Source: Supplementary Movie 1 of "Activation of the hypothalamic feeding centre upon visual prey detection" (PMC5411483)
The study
The authors image neuronal calcium in zebrafish larvae, free-swimming or held in agarose, to test whether and how visual information about prey reaches the inferior lobes of the hypothalamus (ILH), a proposed feeding centre.

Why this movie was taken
It accompanies the first free-swimming recordings. A previously unfed larva (4 d.p.f. in the matching figure) is in a small chamber with paramecia as prey. The Gal4 line hspGFFDMC76A drives the calcium sensor GCaMP6s (brighter when calcium rises) in the ILH; this line also labels the preoptic area and epithelium. Epi-fluorescence, recorded at 100 frames per s. Bottom: raw fluorescence, contrast enhanced, with the ILH labelled and a paramecium (dark) circled in yellow at the start. Top left: the same larva after image registration, which holds it in place. Top right: registered image normalized to the initial frame, in pseudo-colour. The stage was moved by hand to re-centre the larva when it left the view, and registration does not remove all movement artefacts. Printed clock 0.00 to 3.68 s; no scale bar in the frames shown.

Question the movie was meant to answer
Does ILH calcium change when a free-swimming larva is with prey, and if so, when relative to the larva's behaviour?

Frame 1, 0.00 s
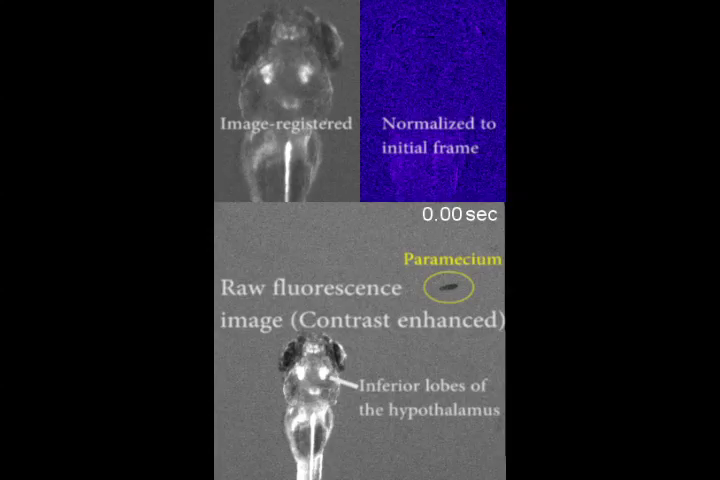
A hungry zebrafish larva shares a chamber with live prey, and the experiment asks whether its hypothalamic feeding centre responds to that prey. From other work, a small moving object excites retinal ganglion cells, whose axons reach the tectum and pretectum. These areas help drive hunting: the eyes converge, the larva turns and approaches in brief swims, then strikes. Whether this visual information also reaches the inferior lobes is the open question. GCaMP6s brightens as calcium enters active neurons, so it reports their pooled firing, with a rise and decay slower than the spikes or the movements themselves.

The two lobes stand out as a bright pair behind the eyes. This brightness mixes sensor abundance with resting calcium, so it does not show that they are active. The normalized map is low and nearly uniform because this frame is its own reference. Other labelled tissue, probably including preoptic area and epithelium, is also bright, so only a change confined to the lobes will be persuasive.

The trunk is straight, with no turn under way. The paramecium lies mostly to one side, nearly 60° off the body axis and more than two head widths from the snout. The eyes tilt inward at the front, but one frame cannot say whether they have already converged or whether the larva has noticed its prey.

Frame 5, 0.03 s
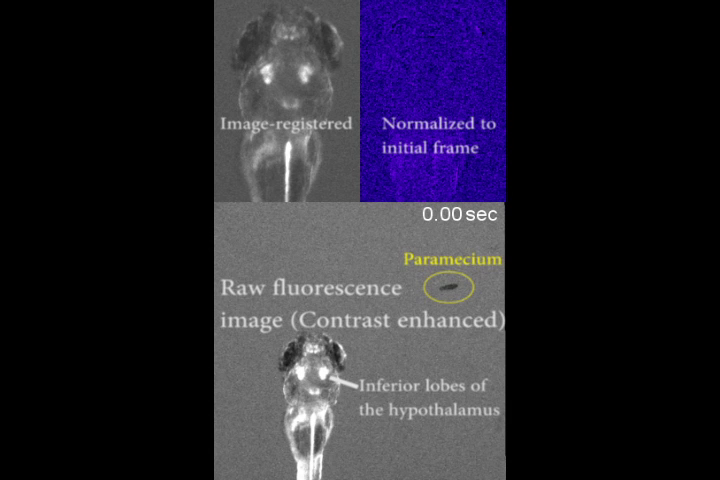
The larva and its prey have not visibly changed, and probably no biological time has passed: the clock still reads 0.00 s, so this looks like the opening image held for its labels. The paramecium, which normally swims almost continuously, keeps the same place and orientation, and the larva's eyes and trunk hold the same pose. The steady fluorescence of the inferior lobes therefore cannot be read as a lack of response to prey.

The normalized map shows a faint trace over the anterior trunk from the start. That trace does not grow beyond the speckle and lies outside the lobes, so it is more likely residual misalignment or noise than neuronal calcium. It also gives a sense of how far a lobe signal must rise to be convincing.

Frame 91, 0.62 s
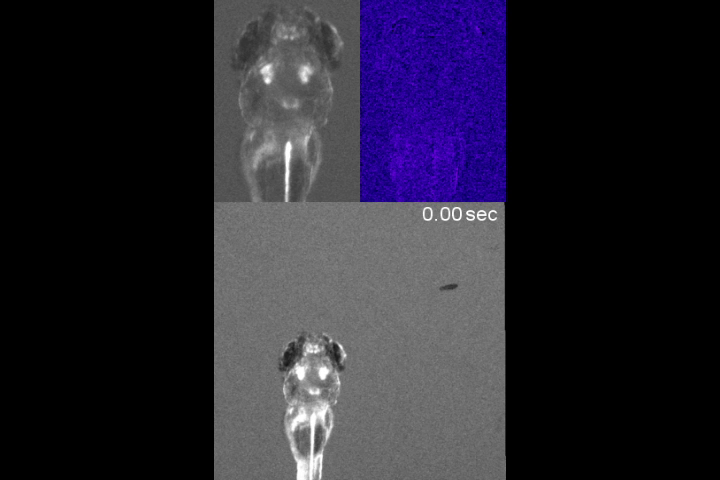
The larva, its prey and the inferior lobes are still at the starting instant, so nothing biological has happened yet. The paramecium makes this much firmer than before. From other work, paramecia swim at about a millimetre per second, several body lengths in the 0.6 s of playback, yet this one has kept its exact place and tilt while the clock stays at 0.00 s. The opening image is evidently being held, with only its labels now gone.

The unchanged eyes and straight trunk therefore do not show a larva ignoring its prey, and the steady GCaMP6s signal in both lobes is a reference level, not a measured quiet period. Because no time before this instant is shown, the lobes could already be partly active here; the normalized map can report only departures from this state. The faint trace over the trunk is still there in the held image, which again argues against it being a calcium response.

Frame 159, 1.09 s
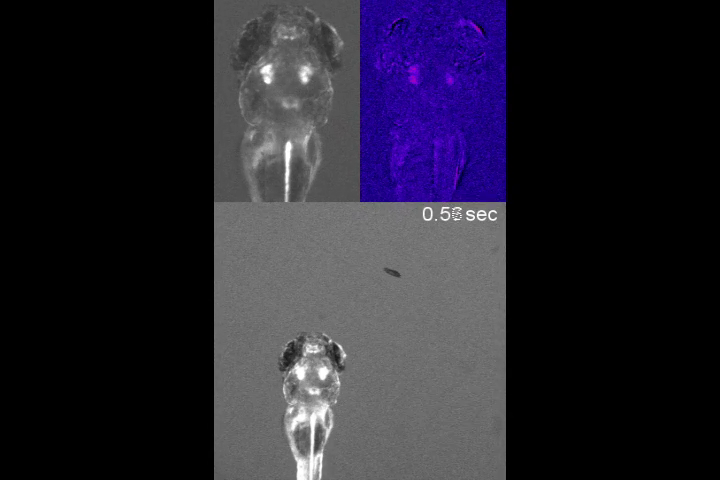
Neurons in the inferior lobes become more active while the prey swims closer and the larva stays in place. GCaMP6s starts to climb almost as soon as the clock runs and peaks near 0.4 s, about 15% above its start in one lobe and 10% in the other, then nearly levels off by about 0.5 s, while the trunk stays straight. This increase therefore precedes any swim in the recording and cannot be feedback from one. Its confinement to the paired lobes favours calcium over general brightening; the thin streak along the flank looks like an edge misalignment.

The paramecium moves toward the larva's midline, its bearing falling from nearly 60° to about 40°, so visual drive is a plausible cause, but arousal or a hunting command already under way could also contribute. The lobe opposite the prey becomes the stronger one. That might reflect crossed retinal input, although both lobes respond and one episode cannot establish it.

The eyes do not converge during this rise: the angle between their long axes stays near 59°, within a degree or two. The paired bright and dark rims differ in sign between the eyes, so they reflect at most a slight shared shift. The lobes thus become active with no new convergence, though the eyes could already have been partly converged at the start.

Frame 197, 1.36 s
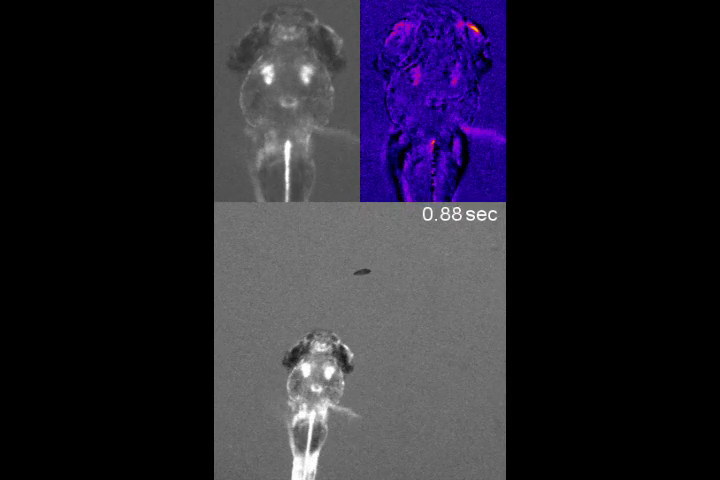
The larva now switches from watching to acting: both pectoral fins swing out from the flanks at about 0.82 s on the clock, and by 0.88 s its head has begun to turn toward the prey. The fins then beat out of step, so the prey-side fin that is out at 0.88 s is probably one phase of a slow-swim stroke. In other larvae, tail bending rather than fin action predicts how far a hunting turn goes (PMC3281131).

The eyes converge as the bout starts. From about 0.82 s the eye opposite the prey rotates nasally first and the prey-side eye follows, and the angle between them grows from about 59° to 75° within some 80 to 100 ms. In other work, convergence marks the start of a hunt.

Inferior lobe GCaMP6s stayed raised, sagging only slightly, until 0.80 s, so lobe activity preceded both the first swim and this convergence by several tenths of a second. It therefore fits prey detection or hunting preparation, though order alone does not prove cause. The lobe signal at 0.88 s is uncertain, because movement now leaves misaligned edges throughout the head and trunk.

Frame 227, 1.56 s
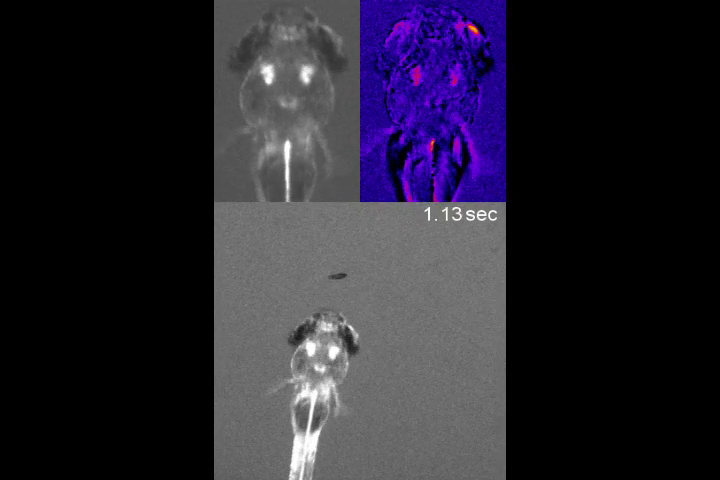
The larva is now approaching its prey in short bouts. After the first bout it folds both pectoral fins against its flanks and nearly stops from about 0.92 to 1.05 s, while the paramecium keeps drifting toward its midline. It then advances again: the prey-side fin is out at 1.09 s, and by 1.13 s that fin has swept back as the other extends, the alternation known from slow forward swims in other larvae (PMC3281131). The prey is now almost straight ahead, at roughly half its 0.88 s distance.

The eyes stay converged through the pause and the second bout, near 75°, so the larva remains in its hunting posture between swims.

GCaMP6s stays above its starting level in both lobes even while the body is still, so movement artefact alone is an unlikely explanation. Sustained prey drive or a hunting state could maintain it. During the pause the prey-side lobe stands about 20% above its start and the other about 10%, the reverse of the earlier order. The head pose also changed with the first bout, so this need not be neural, but it gives no support to a simple crossed-input interpretation.

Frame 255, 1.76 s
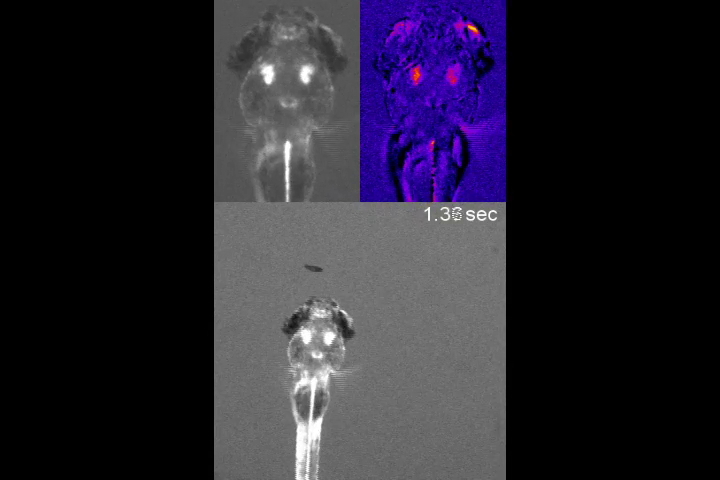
The larva is tracking its prey in a stop-and-go approach, and its inferior lobes become more active during the stop. It folds its pectoral fins by about 1.18 s and barely moves until 1.29 s, while the paramecium swims across its midline to the other side. A new bout begins by 1.30 to 1.32 s: the fins swing out again, the head and trunk rotate a few degrees toward the prey's new side, and the larva gains slightly on it. This small reorientation after the prey crosses suggests updated visual guidance.

GCaMP6s climbs steadily in both lobes through the stop, from about 17% and 21% above the start to about 24% and 30%, before the bout and with the body still, so this is probably a real calcium increase. Stronger drive from the nearby, centred prey or preparation for the next swim could explain it; slow sensor kinetics also allow a delayed response to the previous bout. The two lobes rise together as the prey crosses from one side to the other, giving no support to a simple crossed-input explanation. The eyes stay converged throughout.

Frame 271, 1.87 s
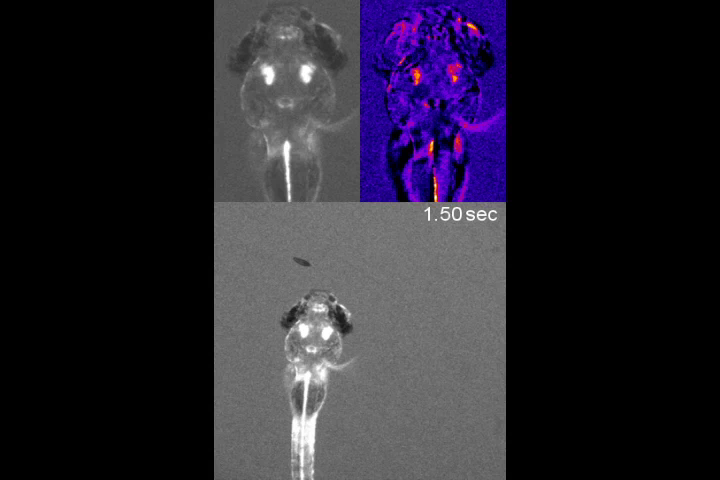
The larva keeps swimming after its prey but does not close on it. From 1.36 to 1.50 s its pectoral fins make repeated, largely alternating strokes and the trunk shifts against the head, consistent with a slow-swim rhythm driven by hindbrain and spinal circuits. The paramecium swims ahead and further to the side, so the gap stays about the same or widens slightly. The larva's heading barely changes, so this part of the bout shows no clear further correction toward the prey's new side.

Both inferior lobes stay well above their starting GCaMP6s level, but they now diverge. The lobe on the side away from the prey brightens, chiefly toward its rear, to about 45% above its start, while the prey-side lobe slips back to roughly 20 to 25%. The gain could be rising activity, or slow indicator kinetics following earlier firing, but the split is tentative: signal along the trunk midline and one flank grows simultaneously, beside dark edges, as expected from displacement rather than neuronal calcium. Sustained activity through swimming is the firmest reading, with a possible added rise in one lobe.

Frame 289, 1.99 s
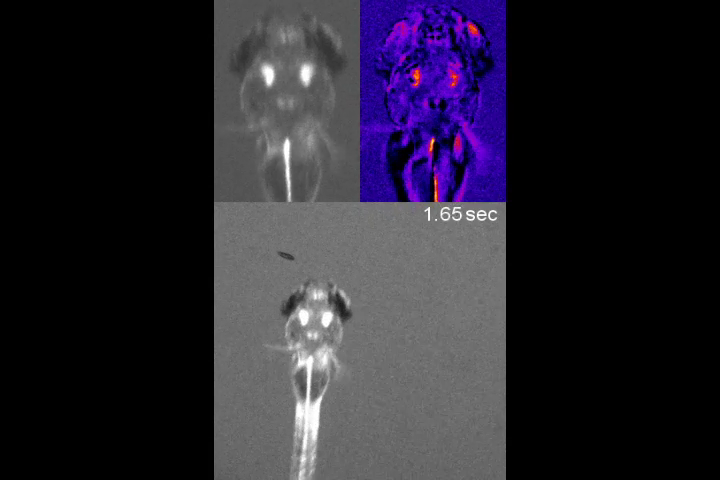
The larva pauses briefly between swims, then pushes forward, but its prey slips further to the side. It folds both pectoral fins against its flanks and barely moves from about 1.55 to 1.57 s, while the paramecium drifts away. The fins open at 1.60 s and the body surges ahead by 1.65 s, with the prey-side fin out and the other swept back. The trunk bends slightly, but the head does not turn toward the paramecium. The surge therefore recovers only a little of the distance lost in the pause, while the prey moves from about 20° to nearly 30° off-axis. The larva may be committed to a bout launched on earlier visual information, or a turn may simply come later. The eyes remain converged.

Both inferior lobes keep their raised GCaMP6s signal through the pause, when the head is sharp and still: about 43% above the start in the lobe away from the prey and 24% in the other. This supports a real calcium increase in the former, not just swimming artefact. The brightest zones dim once the surge starts, but the head blurs simultaneously and the total signal of each lobe does not fall, so this is not evidence of falling activity.

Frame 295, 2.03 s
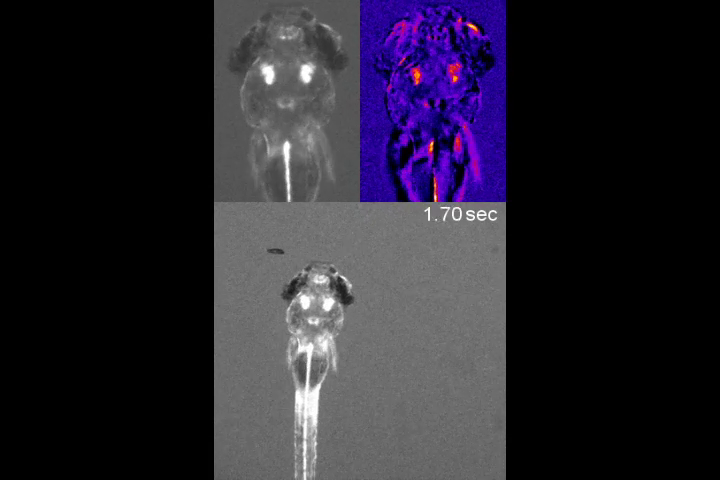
The larva ends this short bout without turning toward its prey. Its pectoral fins alternate once more, the far-side fin out at about 1.66 to 1.67 s and the prey-side fin trailing back by 1.68 s, and then both fold against the flanks by 1.70 s. The trunk straightens and most of the forward progress comes before 1.68 s, so swim drive is probably shutting off. Because the head holds its heading while the paramecium swims sideways, the prey now lies nearly level with the snout and well off to the side. The surge changed the angle to the prey rather than closing the gap, which fits a bout that was not steered by the prey's latest position.

Both inferior lobes regain clear GCaMP6s signal as the head sharpens, confirming that their dimming during the surge was mostly blur. The far-side lobe looks broader than before, but 50 ms is short for this sensor and focus changed too, so sustained activity is the safer reading.

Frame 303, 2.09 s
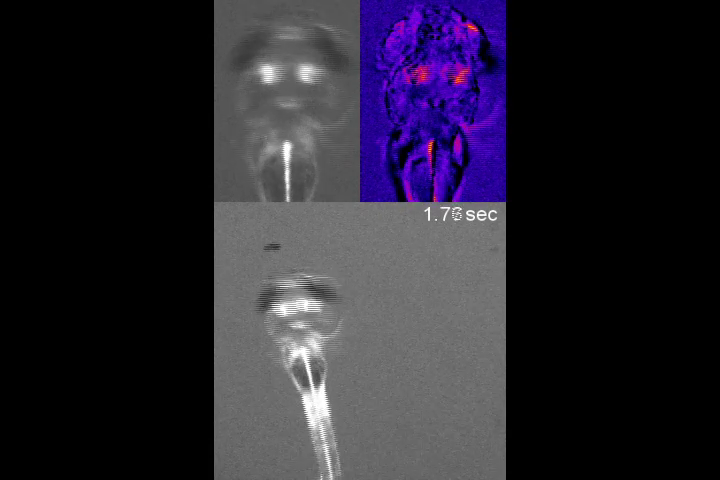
The larva now makes the turn toward its prey that was missing from the last bout. It rests with both pectoral fins folded from 1.70 to 1.74 s while the paramecium drifts slightly further away. Then, within about 20 ms, the head swings toward the prey, the caudal trunk swings the opposite way and the far-side fin spreads. The head blurs more than the trunk around the swim bladder, so the body is probably pivoting near there. The earlier surge was therefore more likely a brief lag in steering than a loss of interest. Prey off to the side, signalled through visual areas such as the tectum, probably drives asymmetric hindbrain and spinal output here.

Both inferior lobes hold their raised GCaMP6s signal through the still pause, with no added step before the turn. That fits a sustained prey-related or hunting state better than a separate signal for each turn, although a slow sensor could miss a brief trigger. Once the head swings, the lobes smear sideways, so their apparent broadening is motion, not new activity.

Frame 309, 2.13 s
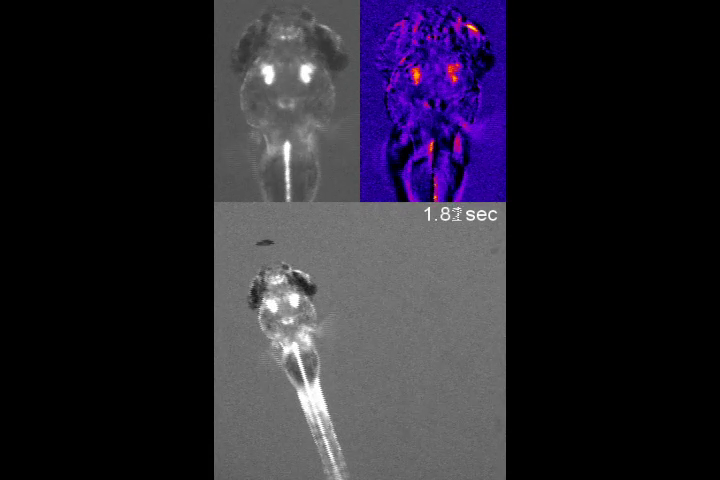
The larva completes a turn of about 20° that brings its prey back toward the front. By about 1.78 to 1.79 s the head has swung toward the paramecium, and the trunk has rotated to line up behind it, so the initial bend becomes a new heading. The snout also gains on the prey, which now lies less than a head width away and almost on-axis. In other larvae, such J-turn-like corrections orient the animal to its prey before a strike (PMC3281131).

The head then barely moves from 1.79 to 1.82 s while the pectoral fins keep beating. The far-side fin reaches forward, sweeps back as the other opens, then starts outward again, so fin motor output outlasts the rotation and may help with slow swimming or stabilization. The eyes still angle inward, consistent with maintained convergence.

Both inferior lobes reappear compact and well above their starting GCaMP6s level as the head sharpens. Their clearer signal mainly reflects lost blur. They are also slightly brighter than before the turn, about 5 to 7% of the starting level, but tissue around and ahead of them has brightened too. A new head pose is therefore as likely as a fresh response to realignment, and sustained activity through the turn is the safer reading.

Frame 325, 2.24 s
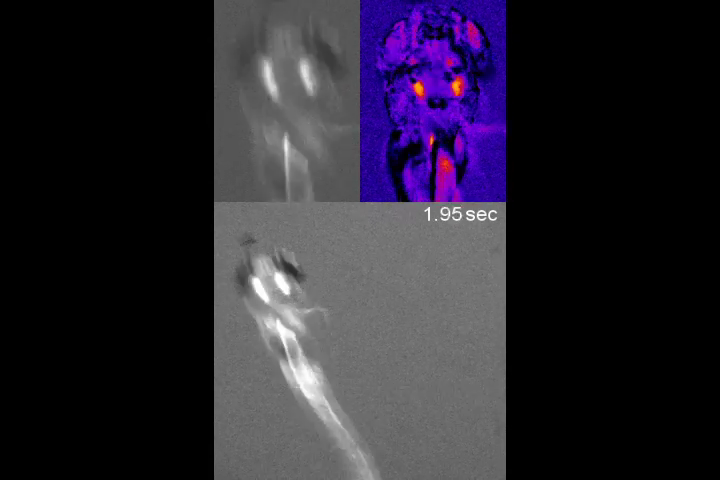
The larva shifts abruptly from slow positioning to a forceful lunge at its prey. From 1.82 to 1.92 s its head holds almost still, with only a slow forward creep, while the pectoral fins keep stroking and the paramecium drifts sideways ahead of it. The trunk begins to shift at about 1.92 s. By 1.95 s the head has surged forward and toward the prey, with the trunk bent behind it, and the snout lies very close to the paramecium. Fast, high-amplitude axial muscle drive has probably replaced the fin-dominated rhythm. This could be a capture strike or a vigorous approach bout; no contact or ingestion is visible. The paramecium also smears, perhaps because displaced water carries it.

GCaMP6s stays high in both inferior lobes while the head is nearly still and creeps up by a further few percent, most clearly in the prey-side lobe, without an abrupt step before the lunge. This gentle ramp fits hunting-related activity that builds as the prey is held close ahead better than a discrete strike trigger, but it is small enough for a slight pose change to explain. The displaced lobe signals at 1.95 s coincide with severe blur, so they do not establish a new calcium rise.

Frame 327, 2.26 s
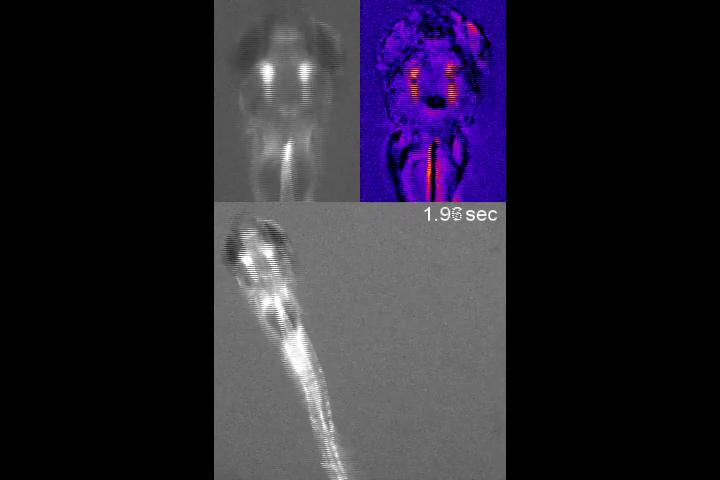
The larva drives its lunge through the spot where the prey had been. Between 1.95 and 1.96 s on the clock its head surges forward and the tail sweeps across, largely straightening the bend. The pectoral fin that was spread is now tucked against the flank. In other work, larvae fold their fins during fast swimming, so this supports axial muscle having taken over propulsion from the fin rhythm.

The paramecium can no longer be distinguished, and the snout now covers its last position. It may have been captured, but it could equally be hidden by the blurred head or pushed aside. The mouth is not resolved, so a strike is more likely than before but ingestion remains unproven.

Both inferior lobes still carry raised GCaMP6s signal, but the surge stretches them along the body axis, and the apparent split within each lobe comes from two blended video frames. No strike-related rise or fall in calcium can be read here.

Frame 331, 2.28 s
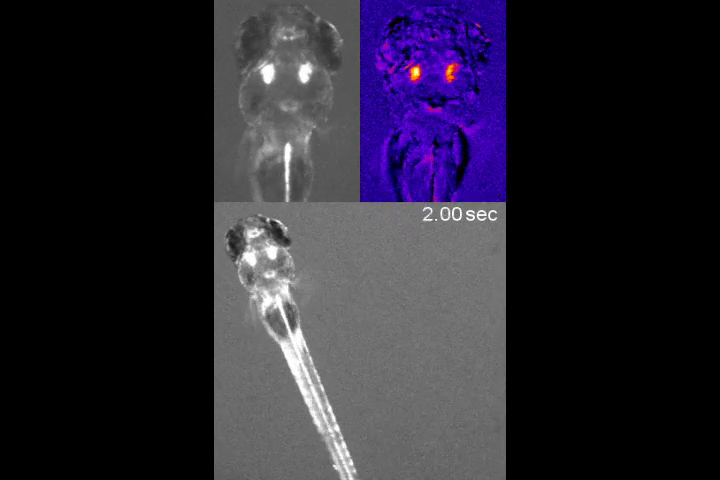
The lunge ends abruptly, the larva appears to brake, and its eyes swing apart. The head barely advances after about 1.97 s on the clock, and the trunk straightens by 1.98 s, so the strong axial muscle drive has probably stopped. Both pectoral fins then open away from the flanks by about 1.99 s, more symmetrically than in the earlier alternating strokes. In other work, simultaneous extension of both fins follows almost all strikes and grows with strike speed, as expected of braking (PMC3281131).

The eye-axis angle, near 73° before the lunge, falls below 50° by 2.00 s, so the larva abandons convergence within about 30 ms of stopping. In other larvae this divergence marks the end of a hunt (PMC7561354). It fits a completed strike but occurs whether or not prey is taken.

The paramecium is still not visible even though the head is now sharp. Capture is therefore more plausible, but the prey could lie beneath the head, out of focus or outside the view.

Both inferior lobes return as compact regions of raised GCaMP6s, while the streaks along the trunk midline fade as alignment recovers. This separation shows that lobe activity outlasts the lunge, but their clearer signal need not mean a new rise, and slow sensor decay could bridge these 40 ms.

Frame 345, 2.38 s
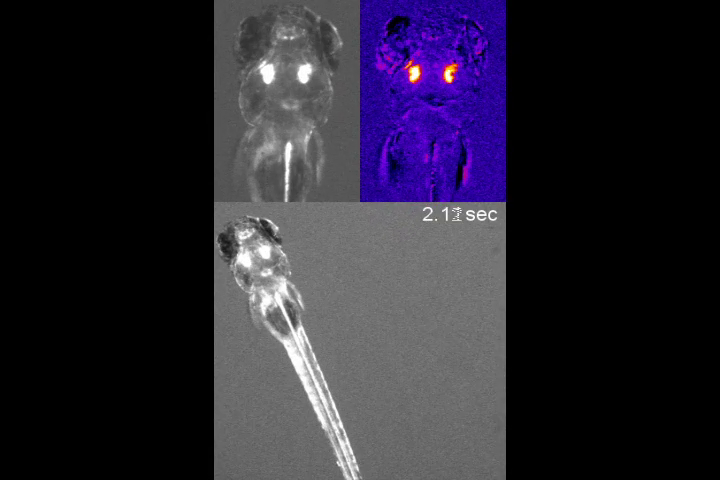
The larva comes to rest after its lunge, and its inferior lobes become more active. One pectoral fin reaches out at 2.04 s on the clock and sweeps back by 2.06 s as the other opens, then both lie along the flanks by about 2.10 s. The head pivots about 8°, and the trunk stays nearly straight. In other larvae, fast strikes are followed by two or more strong fin extensions (PMC3281131), so this second stroke probably continues the braking or steadies the body.

GCaMP6s rises progressively and steeply in both lobes, from about 45% and 55% above the start at 2.00 s to about 65% and 70% by 2.10 s, and keeps growing after 2.06 s, when the head is sharp and almost still. Because the trunk artefacts fade meanwhile, a real calcium increase is likely, although better alignment may contribute. It could be the slow sensor's delayed report of firing around the lunge, continuing hunting drive, or mouth and taste signals if prey was caught. In other larvae these hypothalamic neurons respond more strongly to eating prey than to prey cues alone (PMC6799978). The paramecium remains unseen, so capture is unproven. The eyes stay diverged, near 45°, so the lobes are becoming more active after the larva has given up its hunting eye posture.

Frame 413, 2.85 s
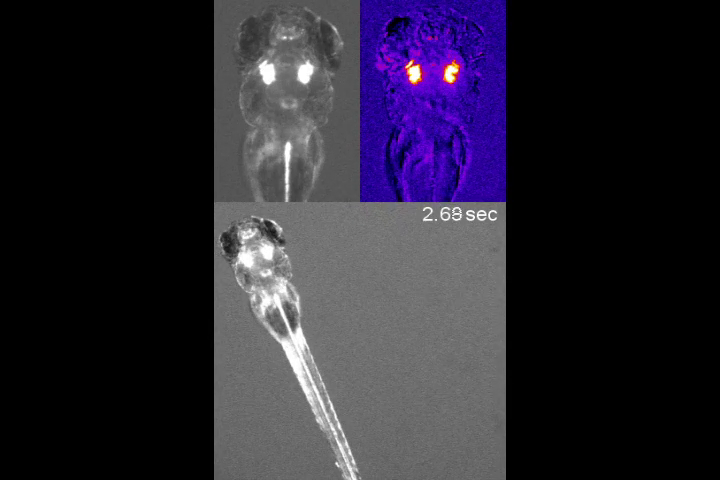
The larva now rests after its lunge while its inferior lobes become more active than at any earlier well-aligned moment. GCaMP6s climbs in both lobes from 2.12 to about 2.4 s on the clock, then nearly levels off and remains high to 2.68 s. The trunk hardly bends, the pectoral fins settle against the flanks and the head only drifts slightly. This strengthens the earlier case for a real calcium rise, since swimming has stopped and other tissue does not brighten to match. The faint glow around the lobes is probably their own scattered light, and the plateau could partly be display saturation.

The sensor's slow kinetics could carry firing from the lunge into the early rise, but a high signal about 0.7 s after it suggests that firing continued. A persistent hunting state could sustain it, as could mouth or taste input if prey was caught. The paramecium remains unseen and no swallowing is resolved, so these cannot be separated.

